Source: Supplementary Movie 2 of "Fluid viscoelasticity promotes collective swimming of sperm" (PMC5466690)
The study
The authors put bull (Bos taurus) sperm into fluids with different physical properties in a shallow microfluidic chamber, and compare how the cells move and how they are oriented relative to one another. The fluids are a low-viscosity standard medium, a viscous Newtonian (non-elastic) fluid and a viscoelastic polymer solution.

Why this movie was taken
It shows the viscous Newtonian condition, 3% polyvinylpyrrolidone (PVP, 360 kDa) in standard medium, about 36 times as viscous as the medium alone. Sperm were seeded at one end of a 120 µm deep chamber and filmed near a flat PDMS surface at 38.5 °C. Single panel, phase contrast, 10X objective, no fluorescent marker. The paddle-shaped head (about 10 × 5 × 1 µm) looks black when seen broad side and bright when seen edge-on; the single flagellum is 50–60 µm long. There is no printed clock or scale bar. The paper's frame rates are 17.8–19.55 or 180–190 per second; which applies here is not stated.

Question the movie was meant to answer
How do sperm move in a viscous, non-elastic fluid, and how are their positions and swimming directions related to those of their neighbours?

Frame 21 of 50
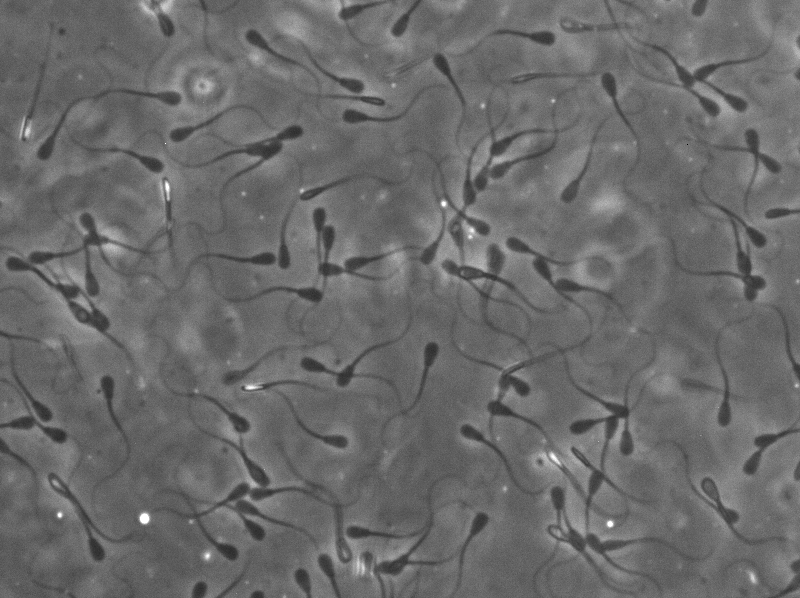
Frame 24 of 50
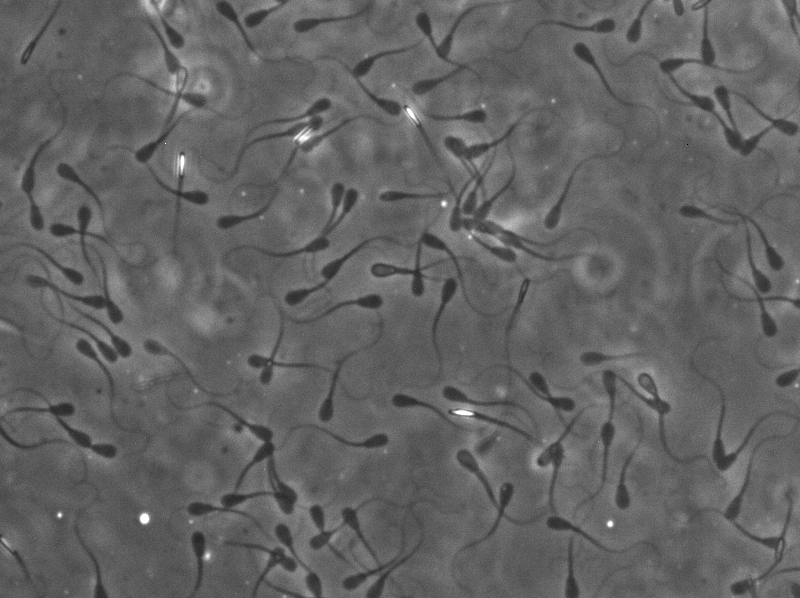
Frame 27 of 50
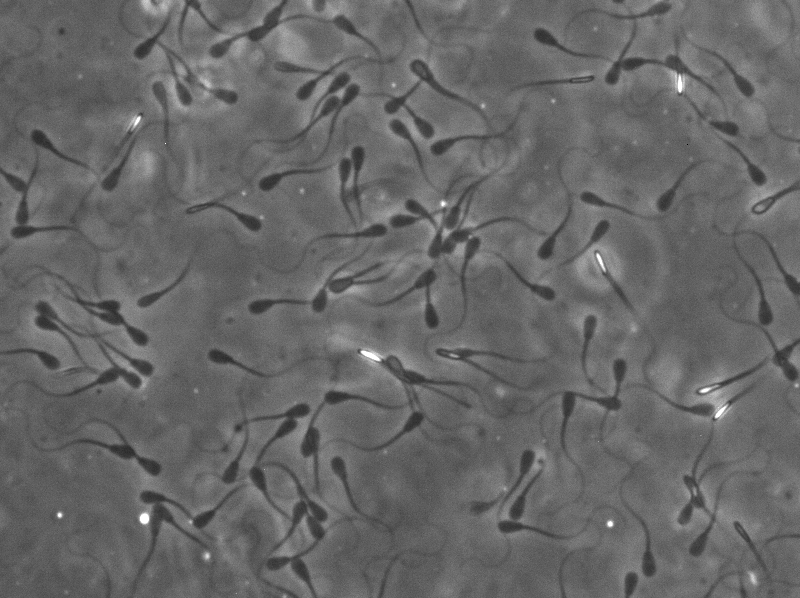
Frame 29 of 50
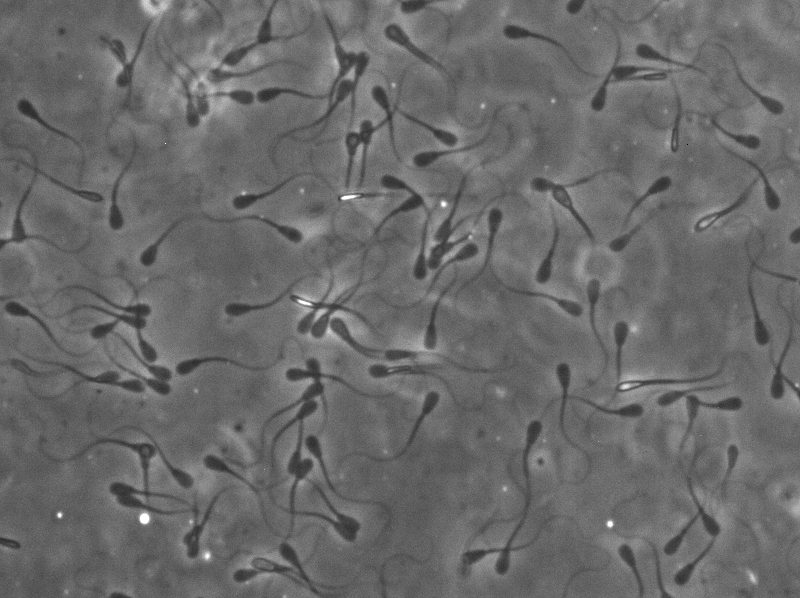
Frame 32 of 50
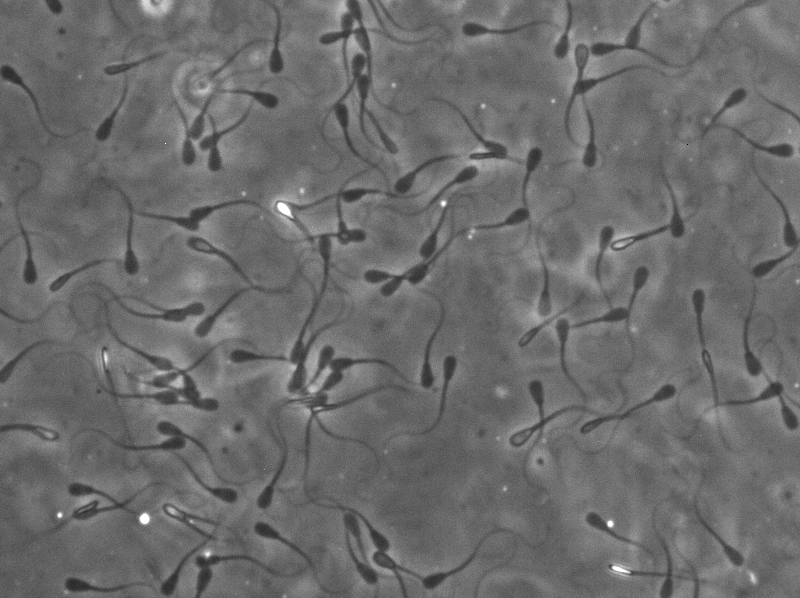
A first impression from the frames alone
A convoy of slow sperm appears to stay together for over ten frames and turn as a unit. My notes treated the packed rightward sperm at the left as separate local groupings. In the close-ups, about four to seven broad-side heads form a compact bundle pointing diagonally down and right around frames 20-24. A bundle in the position it should have reached points mostly right by 29-31, then loosens by 34. If these are largely the same cells, the group far outlasts the roughly four frames in which half of the aligned pairs part, and it does so in a fluid without elastic stress. The swing is to the cells' left as displayed, the same sense in which most slow cells curve. Inference: sperm sharing the same intrinsic curvature and speed can turn in parallel and stay together without binding, so chirality could keep a group coherent. Steric packing or hydrodynamic coupling could add to this. Single cells were not tracked through every frame.

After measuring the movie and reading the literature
Some sperm travel together without strongly elastic fluid
In one recording of bull sperm in a thick, nearly non-elastic fluid, three or four cells swam side by side for 10 to 20 frames while curving the same way, and close parallel pairs in that recording tended to stay together longer than overlaid cells that could not affect each other.

What could not be shown comes first. There is one PVP movie, no usable negative movie and no measurement of flagellar phase or contact, and the tracker lost 28 of 53 close pairs before eight frames. The cause of what follows is inferred.

The convoy is real. Followed at full frame rate, two cells stay 12-25 px apart from frame 12 to 32, a third is with them until about frame 29, and a fourth joins from another direction by frame 16. They are the same cells, not successive replacements. Three turn left by about 40-70 degrees. They do not turn as one body: one cell swings further and leaves, another lags, and the core pair parts after frame 32. Their turning rate is ordinary for this movie, and the four-cell group alone would not stand out from chance (P 0.07-0.24).

The first reader proposed that shared handedness keeps such cells together without interaction. I tested this with pairs that cannot interact, made by superimposing the movie on a rotated or mirrored, time-shifted copy and tracking the composite. Among pairs whose fate at eight frames is known, 17 of 25 real pairs were still together, against 13 of 55 same-handed and 19 of 82 opposite-handed overlay pairs. Matched for speed and heading the counts are 12 of 15, 1 of 13 and 5 of 19. Handedness had no consistent effect: opposite-handed pairs parted sooner at two cut-offs and later at a third. The excess is less certain at the tightest cut-off, where matched intervals overlap, and for newly formed pairs. The same test picks out the known clustering in PAM (0.84 against 0.38).

The likeliest reading is short-range coupling between wall-hugging cells by flow, synchrony, contact or weak elasticity. The last cannot be dismissed: the supplement plots PVP's storage modulus rising to about 1 Pa at high rate, near that of 0.7% PAM.

The paper half-reports this. It mentions rare transient pairings in PVP and plots clusters of up to about four, without lifetimes, while captioning the movie as showing no collective swimming. The kind of behaviour is known: 212 of 526 slithering bull sperm moved in synchrony, up to four together and up to 15 µm apart (PMC4667638). What is left as new is a pair lifetime in PVP set against non-interacting controls, and evidence against handedness as a sufficient cause. A second PVP field at high frame rate, with flagellar phase and longer tracks, would decide it.

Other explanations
1. Shared curvature and speed alone (first reader's proposal). About 15%. Non-interacting overlay cells carry the same curvature yet part sooner. Making one layer opposite-handed has no consistent effect: survival falls 0.33 to 0.18 at 42 px and 0.40 to 0.34 at 50 px, but rises 0.44 to 0.53 at 60 px and 0.18 to 0.33 in a check. Mirroring isolated tracks lowers it slightly (0.49 to 0.43; A-B P 0.029 to 0.024). A small contribution is not excluded; a sufficient one is disfavoured.
2. Chance plus choosing the best example. About 15% for the pair statistics; for the four-cell group itself it is not excluded.
3. Tracking artefact or informative loss. About 15%. Swaps and merges are shared by the overlay, but loss of real pairs just before they part cannot be ruled out.
4. Residual elasticity, a possible form of the coupling. Supplementary Fig. 1B plots a PVP storage modulus rising from about 0.003 Pa at low rate to roughly 1 Pa at 100 per s, near 0.7% PAM there. 'No elastic stress' is thus not secure at fast local deformation. Untested here.
5. Head attachment of the whole group: unlikely, as C and D are mostly 20-60 px from A and cells separate. Brief A-B contact not excluded.
6. Bulk flow: unlikely to act alone, as drift is about 2 px/frame and neighbours cross.

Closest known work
Nearest: PMC4667638 (opened at keyword passages). Over 40% of slithering bull sperm (212 of 526) show synchronised motion, conjoined or up to 15 µm apart, up to four at a time, with trajectories overlaid; path curvature is linked to flagellar bend asymmetry. Same: species, wall-bound planar mode, group size, spacing. Left as new: survival of close pairs against non-interacting controls, and the handedness test, neither seen in those passages.
PMC5466690 (source, opened): transient PVP pairs, dynamic PAM clusters; no PVP lifetimes.
PMC9535079 (opened at keyword passages): clusters in viscoelastic fluid; cites synchrony among 2-4 conjoined bull sperm (Woolley 2009, not opened).
PMC9591104 (opened at keyword passages): bundles of 2-5 bull sperm by head adhesion, not affected by viscosity.
PMC6197292 (opened at keyword passages): simulated hydrodynamic clustering of human sperm in a weakly elastic viscous medium.
PMC10164193, PMC6385212 (abstract openings only): head-attached human sperm groups; theory of ordered chiral active fluids.

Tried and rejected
- Template detector: many tail hits and 180-degree flips; replaced by head-blob detection and motion headings.
- Shared handedness as sufficient cause: disfavoured.
- Four-cell convoy as exceptional: not so.
- Standard medium as negative control: failed, 12 pairs.
- Speed and heading mismatch of overlay pairs as the reason for the difference: matched subset keeps it at 50 and 60 px, less clearly at 42 px.
- Flagellar synchrony: tails look parallel by eye in frames 22-29; not measured.

